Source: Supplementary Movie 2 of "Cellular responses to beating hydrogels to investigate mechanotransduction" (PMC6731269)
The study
The authors make a soft, thin, temperature-sensitive hydrogel film (60/40 NIPAM/NEAM) fixed to a glass coverslip. It contains gold nanorods that turn near-infrared light into heat. They grow L929 mouse fibroblasts on it and study how cells respond to light-triggered mechanical stimulation.

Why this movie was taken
It is the higher-magnification view of a gel under the standard laser setting: 808 nm, 340 mW, 1 Hz, 100 ms on per pulse. It is a single brightfield panel with no fluorescent markers. The gel surface is moulded into parallel ridges and valleys (vertical bands here), and is coated for cell attachment; the elongated cells lie on it. The labels do not say which bands are ridges. A filter keeps the infrared light from the camera, so the laser itself should not be visible. The printed clock runs from 0 to 7900 ms over 80 frames, about 100 ms apart, labelled real time. Scale bar 100 µm.

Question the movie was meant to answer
What, if anything, happens to the ridges and the cells on them while the laser is pulsed, and with what timing and size?

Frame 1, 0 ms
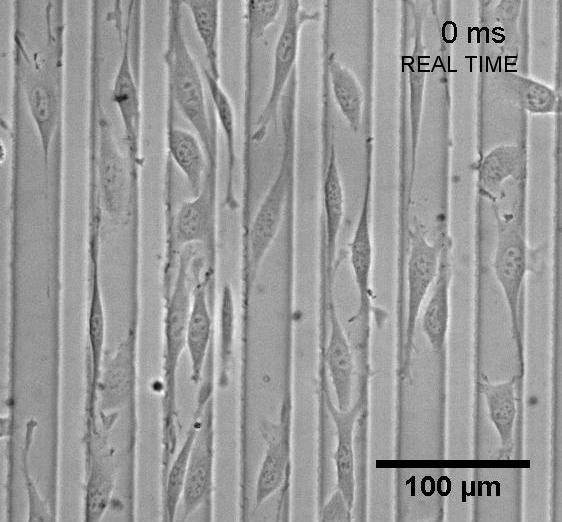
The L929 fibroblasts are at rest on a hydrogel that can act as a light-driven actuator. Below its transition temperature the NIPAM/NEAM network holds water and stays swollen; above it, the polymer chains shed water and collapse. Gold nanorods should turn each 100 ms laser pulse into local heat, and a film this thin could lose and regain water quickly. Because its base is fixed to glass, a collapsing gel should mainly thin and deform near its free surface, pulling on cells through their integrin adhesions. The experiment asks whether the gel moves with each pulse, and whether the cells are passively carried or contract through their own actomyosin, which would probably take seconds or longer.

The fibroblasts look attached and healthy: most are spread spindles with tapered processes, intact nuclei and visible nucleoli, and none is clearly rounded up or blebbing. Most lie within the broader bands, roughly 30 µm wide, with their long axes along the grooves and several pressed against a band edge, as expected from contact guidance. A few occupy the narrower bands or reach across a boundary, so they may report strain between ridge and valley. The straight, parallel edges suggest an undeformed gel, although one frame cannot establish its resting state or the laser's phase.

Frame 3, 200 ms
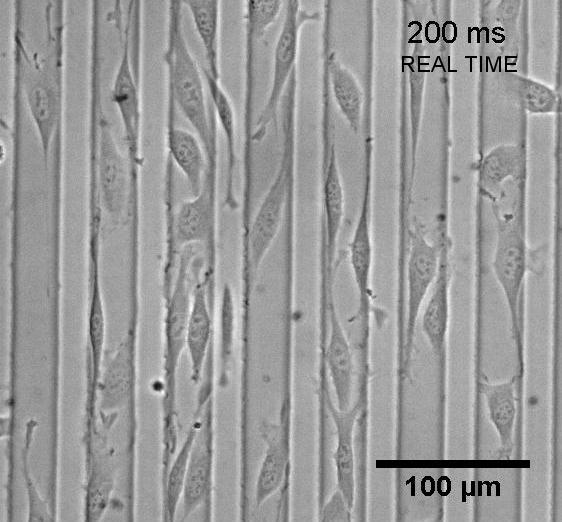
The gel's groove walls change shape or refractive index in one brief stroke, while the fibroblasts on them stay almost where they were. At 100 ms every band edge looks darker and more sharply outlined, and the dark edges of each broad band lie about 0.5 µm further apart than at rest; by 200 ms the spacing is back, but about half of the extra contrast remains. Opposite walls move in opposite directions, so the whole field has not simply shifted. A small loss of water from the heated gel could alter wall slope and refractive index in this way. A brief focus change could also sharpen the edges, and the edge movement need not mean that the bands really widened.

The cells follow only slightly. The nuclei of some cells shift sideways by about 0.2 µm or less and have largely come back by 200 ms; cells reaching across band boundaries neither buckle nor detach. Any lateral strain passed through their adhesions is therefore very small, and I see no active contraction. Recurrence at 1 Hz would tie the edge change to the laser.

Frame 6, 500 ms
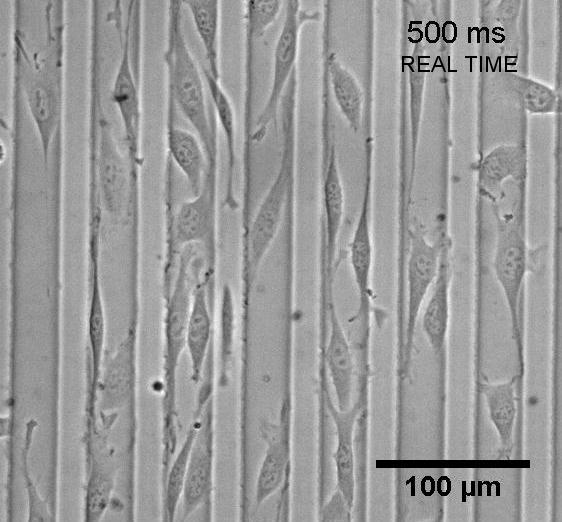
The gel is still relaxing over these 300 ms, while the fibroblasts stay at rest. About half of the groove-wall darkening seen at 100 ms remains at 200 ms, and roughly a tenth at 500 ms, so the wall contrast falls away smoothly with a time constant near 0.2 s. At 300-400 ms the dark edges of the broad bands sit about 0.15 µm closer together than in the first frame, and they begin to move back by 500 ms.

A single focus flicker would be expected to end at once, whereas a smooth tail fits a film that cools and takes water back. In another surface-attached pNIPAAm film with plasmonic heating, reswelling was likewise slower than collapse (PMC9059119). The time a gel needs to exchange water rises with the square of its thickness, so a few tenths of a second is plausible here, although the optics cannot separate cooling from water uptake. A repeat near 1100 ms would favour the laser.

Nuclei, process tips and the cells spanning a band boundary hold their positions. The cells show no delayed shortening or retraction, though half a second is too brief to rule out a slower actomyosin response.

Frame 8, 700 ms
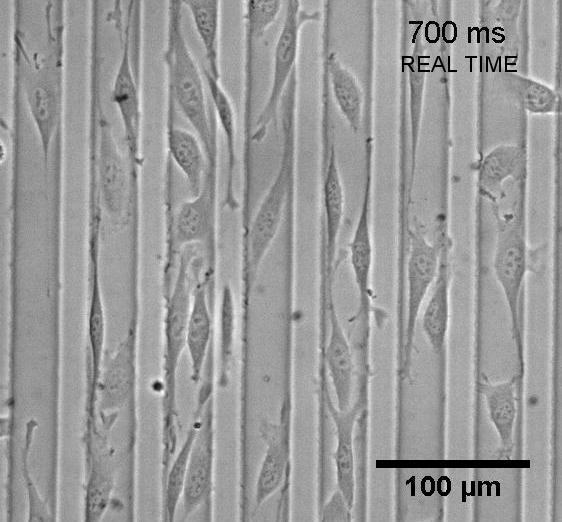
The gel completes the last part of its recovery by about 700 ms, while the fibroblasts stay at rest. The remaining tenth of the groove-wall darkening shrinks to a few per cent, and the dark edges of the broad bands move back by a little under 0.1 µm toward their resting spacing. This tail is too small to see by eye in single frames, but it continues the same smooth relaxation. The film has probably cooled and regained nearly all of its water, leaving it ready for another stroke.

The fibroblasts hold their length and attachment points: the paired spindle cells sharing a groove keep the same gap between them, and processes touching the groove walls neither slacken nor pull back. Any actomyosin response to the earlier stroke is therefore absent or too small to resolve so far. The next pulse, due around 1100 ms if the earlier change was one, remains the real test.

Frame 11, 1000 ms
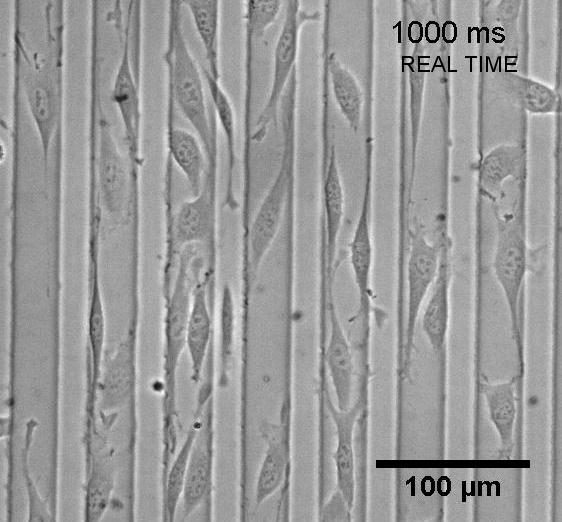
The gel begins a second stroke at 1000 ms, after resting at its starting shape at 900 ms. The groove walls look crisper because they already carry about a third of the darkening reached at 100 ms, and the dark edges of the broad bands have moved apart by about 0.5 µm, the same distance as in the first stroke. Opposite walls again move in opposite directions. The spacing change is far larger than the scatter between quiet frames, so it is not flicker.

The timing fits a 1 Hz drive: the nanorods are probably heating the network during part of this 100 ms frame, and water is starting to leave it. The contrast should therefore rise further if this is the leading edge of a laser pulse.

The fibroblasts keep their adhesions and shape. The thin process lying along a narrow band ends at the same point, and the cell bridging a band boundary neither shortens nor pulls away. Over this first second there is no visible actomyosin contraction, although slower force changes without movement would be invisible in brightfield.

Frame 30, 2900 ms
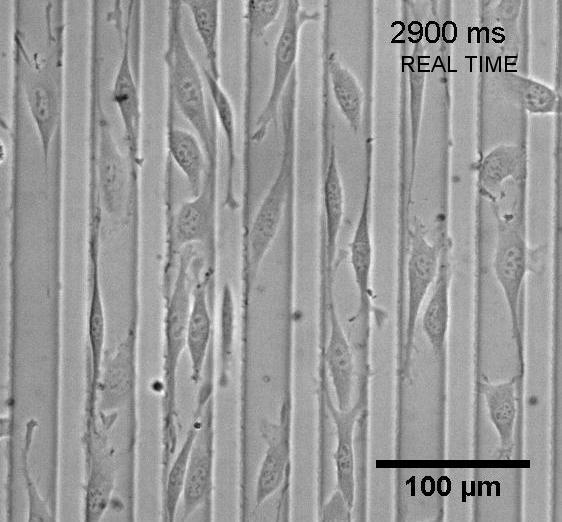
The gel completes two more strokes here, and the fibroblasts ride through both. The groove walls reach full darkness at 1100 ms and again at 2100 ms, the second stroke also starting one frame earlier, at 2000 ms. Each fades with the same time constant of about 0.2 s, and by 2900 ms the walls have their resting contrast and spacing. Strokes at 100, 1100 and 2100 ms match the 1 Hz laser and make a random focus flicker very unlikely. Equal size and full recovery suggest that the heated network loses and regains its water within each cycle, without heat or collapse building up.

The fibroblasts keep their shape, nuclear positions and main attachments, with nuclear shifts of no more than about 0.2 µm during each stroke. The cell bridging the band boundary has neither shortened nor detached. One long process lying along a groove wall is drawing back: its knobbed tip creeps about 0.2 µm toward its own nucleus while the cell body stays still. The creep is steady instead of stepped with the pulses, so it is probably ordinary process retraction by the cell's cytoskeleton. Changes in tension or calcium would not show in unlabelled brightfield.

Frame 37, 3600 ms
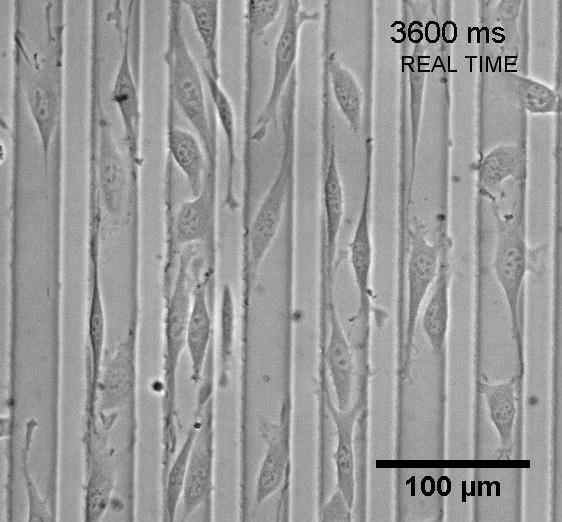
The gel makes a fourth stroke, again in step with the 1 Hz laser, while the fibroblasts keep their shape. The groove walls start to shift at 3000 ms and are darkest and sharpest at 3100 ms, with the dark edges of each broad band about 0.5 µm further apart. The spacing returns by 3200 ms, but the contrast takes longer: about half of it remains at 3200 ms and a tenth at 3600 ms. The onset takes one or two frames and the return several, as expected if the nanorods drive the heating and cooling then lets water back in more slowly. The peak contrast equals that of the earlier strokes, so the gel shows no fatigue and no retained collapse.

Nuclei and cells bridging the groove walls return to their positions of 2900 ms, so the adhesions hold and the strokes do not ratchet the cells along. The long process beside a groove wall continues its slow, smooth retraction by less than 0.1 µm. Apart from that I see no actomyosin shortening. Any lateral stroke carried into the cells is small, brief and reversible.

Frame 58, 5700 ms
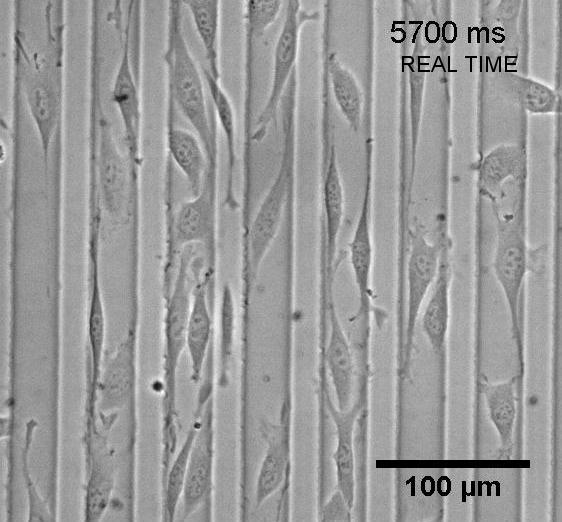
The gel strokes twice more, and the fibroblasts again keep their overall form. The groove walls begin to shift at 4000 ms and are darkest at 4100 ms; they shift again at 5000 ms and are darkest at 5100 ms. Both strokes have about the same size and the same slow fade as before, and by 5700 ms only a few per cent of the extra contrast remains. In the second, slightly more of the change is already present in its first frame, so the pulse falls a little earlier relative to the camera. The 1 Hz response therefore holds without missing a beat. Equal strokes and a stable resting spacing argue against progressive collapse from retained heat.

The fibroblasts keep their nuclei and main contacts with the groove walls in place, and nothing accumulates from stroke to stroke in the cell bodies. The long process beside a groove wall draws back another 0.2 µm toward its nucleus, at about 0.1 µm per second throughout both cycles. Such smooth retraction suggests the cell's own cytoskeleton at work instead of the gel pulling it in steps. Changes in tension without movement would remain invisible.

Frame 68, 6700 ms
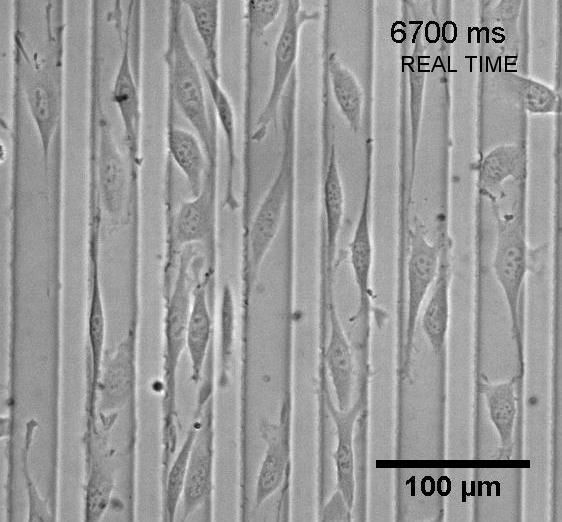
The gel makes one more stroke and returns to the form it had at 5700 ms. The groove walls shift at 6000 ms, are darkest at 6100 ms and have nearly recovered by 6700 ms. The stroke has the size and timing of the earlier ones, so the network appears to collapse partly and reswell without ratcheting. About a second after the previous stroke, it keeps the 1 Hz rhythm.

The fibroblasts hold their attachments: the flared foot of the slender cell in a narrow band stays anchored, and its neighbours' nuclei keep their positions. The retracting process beside a groove wall moves about another 0.1 µm with no jump at the stroke. No cell shows visible rounding or blebbing, or retracts as a whole, which argues against acute heat injury or adhesion failure. In other adherent cells, actin remodelling and mechanosensitive gene regulation typically take minutes, so the absence of a larger shape change after under seven seconds does not exclude signalling.

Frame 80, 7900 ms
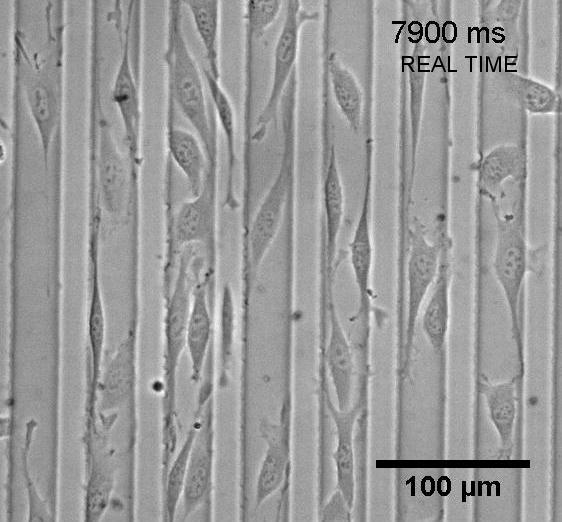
The gel makes another brief, reversible stroke while the fibroblasts keep their overall shape. The groove walls shift at 7000 ms, are darkest and most sharply drawn at 7100 ms, still hold about half of that change at 7200 ms, and are back at rest by 7900 ms. This is the eighth stroke in eight seconds, all about one second apart and nearly equal in size, as expected if nanorod heating drives water out of the network and cooling lets it return. The resting spacing of the walls is within about 0.05 µm of its value in the first frame, so no collapse has accumulated.

By 7900 ms the fibroblasts' nuclei sit where they did at 6700 ms, and their adhesions hold. During the stroke the nuclei shift by about 0.2 µm or less and return. The retracting process beside a groove wall has now shortened by about 0.7 µm over the whole movie, a steady creep that the strokes neither start nor interrupt. No cell has retracted as a whole or blebbed. Vertical strain, tension and signalling cannot be measured here.

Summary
The gel works as a fast, repeatable actuator, very probably driven by the laser: nanorod heating should make the network lose water, and cooling lets it swell again. The groove walls darken and sharpen eight times, with peaks at 100, 1100, 2100, 3100, 4100, 5100, 6100 and 7100 ms. Each stroke develops within one or two frames and then fades with a time constant of about 0.2 s, so recovery takes about 0.6 s and is complete before the next pulse. The strokes neither fade nor grow, so heat and collapse do not accumulate. The L929 fibroblasts stay spread along the grooves through all eight strokes. Their nuclei shift by about 0.2 µm or less and return, and no cell detaches, blebs or shortens as a whole. A few process tips creep by 0.3-0.7 µm over the movie, steadily and without steps at the pulses. The cell bodies thus appear to ride passively, while ordinary process movement continues.

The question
The movie answers on timing: peaks fall near frames 2, 12, 22, 32, 42, 52, 62 and 72, matching the 1 Hz drive. The onset is too fast to resolve at 100 ms sampling, but the return is slower and clear. Size is answered only in part. At the stroke, the dark edges of the broad bands lie about 0.5 µm further apart; 100-200 ms later they lie about 0.15 µm closer than at rest, then drift back. Because wall contrast changes at the same moment, this may reflect slope, height or refractive index as much as true width. The paper's supplement reports ridges of about 32 µm narrowing to about 27 µm during actuation of a gel; the broad bands here, about 31 µm wide, are probably ridges, but I do not see a change that large. In the paper's lower-magnification movie the same 1 Hz change is strongest in the marked ellipse and fades to background far outside it, which argues against a microscope-wide focus change, though local heating of the medium could still bend light. No laser-off recording or pulse marker is shown here.

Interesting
1. Most cells occupy the broader bands, often with long processes along a wall. Contact guidance by the wall, or better coating there, could explain this. I am confident of the distribution, not the cause. Counting cells and staining the coating and paxillin on moulded and flat gels would test it.

2. A few cells bridge a wall, including the one near the upper right, and keep their contacts. They may receive more strain than cells lying within one band, which would make them internal comparisons. This is a guess. Traction microscopy with beads, and calcium or YAP imaging over minutes, could compare the two groups.

3. One spindle cell draws its long process along a groove wall back toward a stationary nucleus at about 0.1 µm per second. Actomyosin retraction of a weakly held tip is likely, and the lack of steps at the pulses argues against the gel dragging it. I am confident of the movement, not of its cause or of whether the laser affects it. Tracking tips with the laser on and off, with and without a myosin inhibitor, would test it.

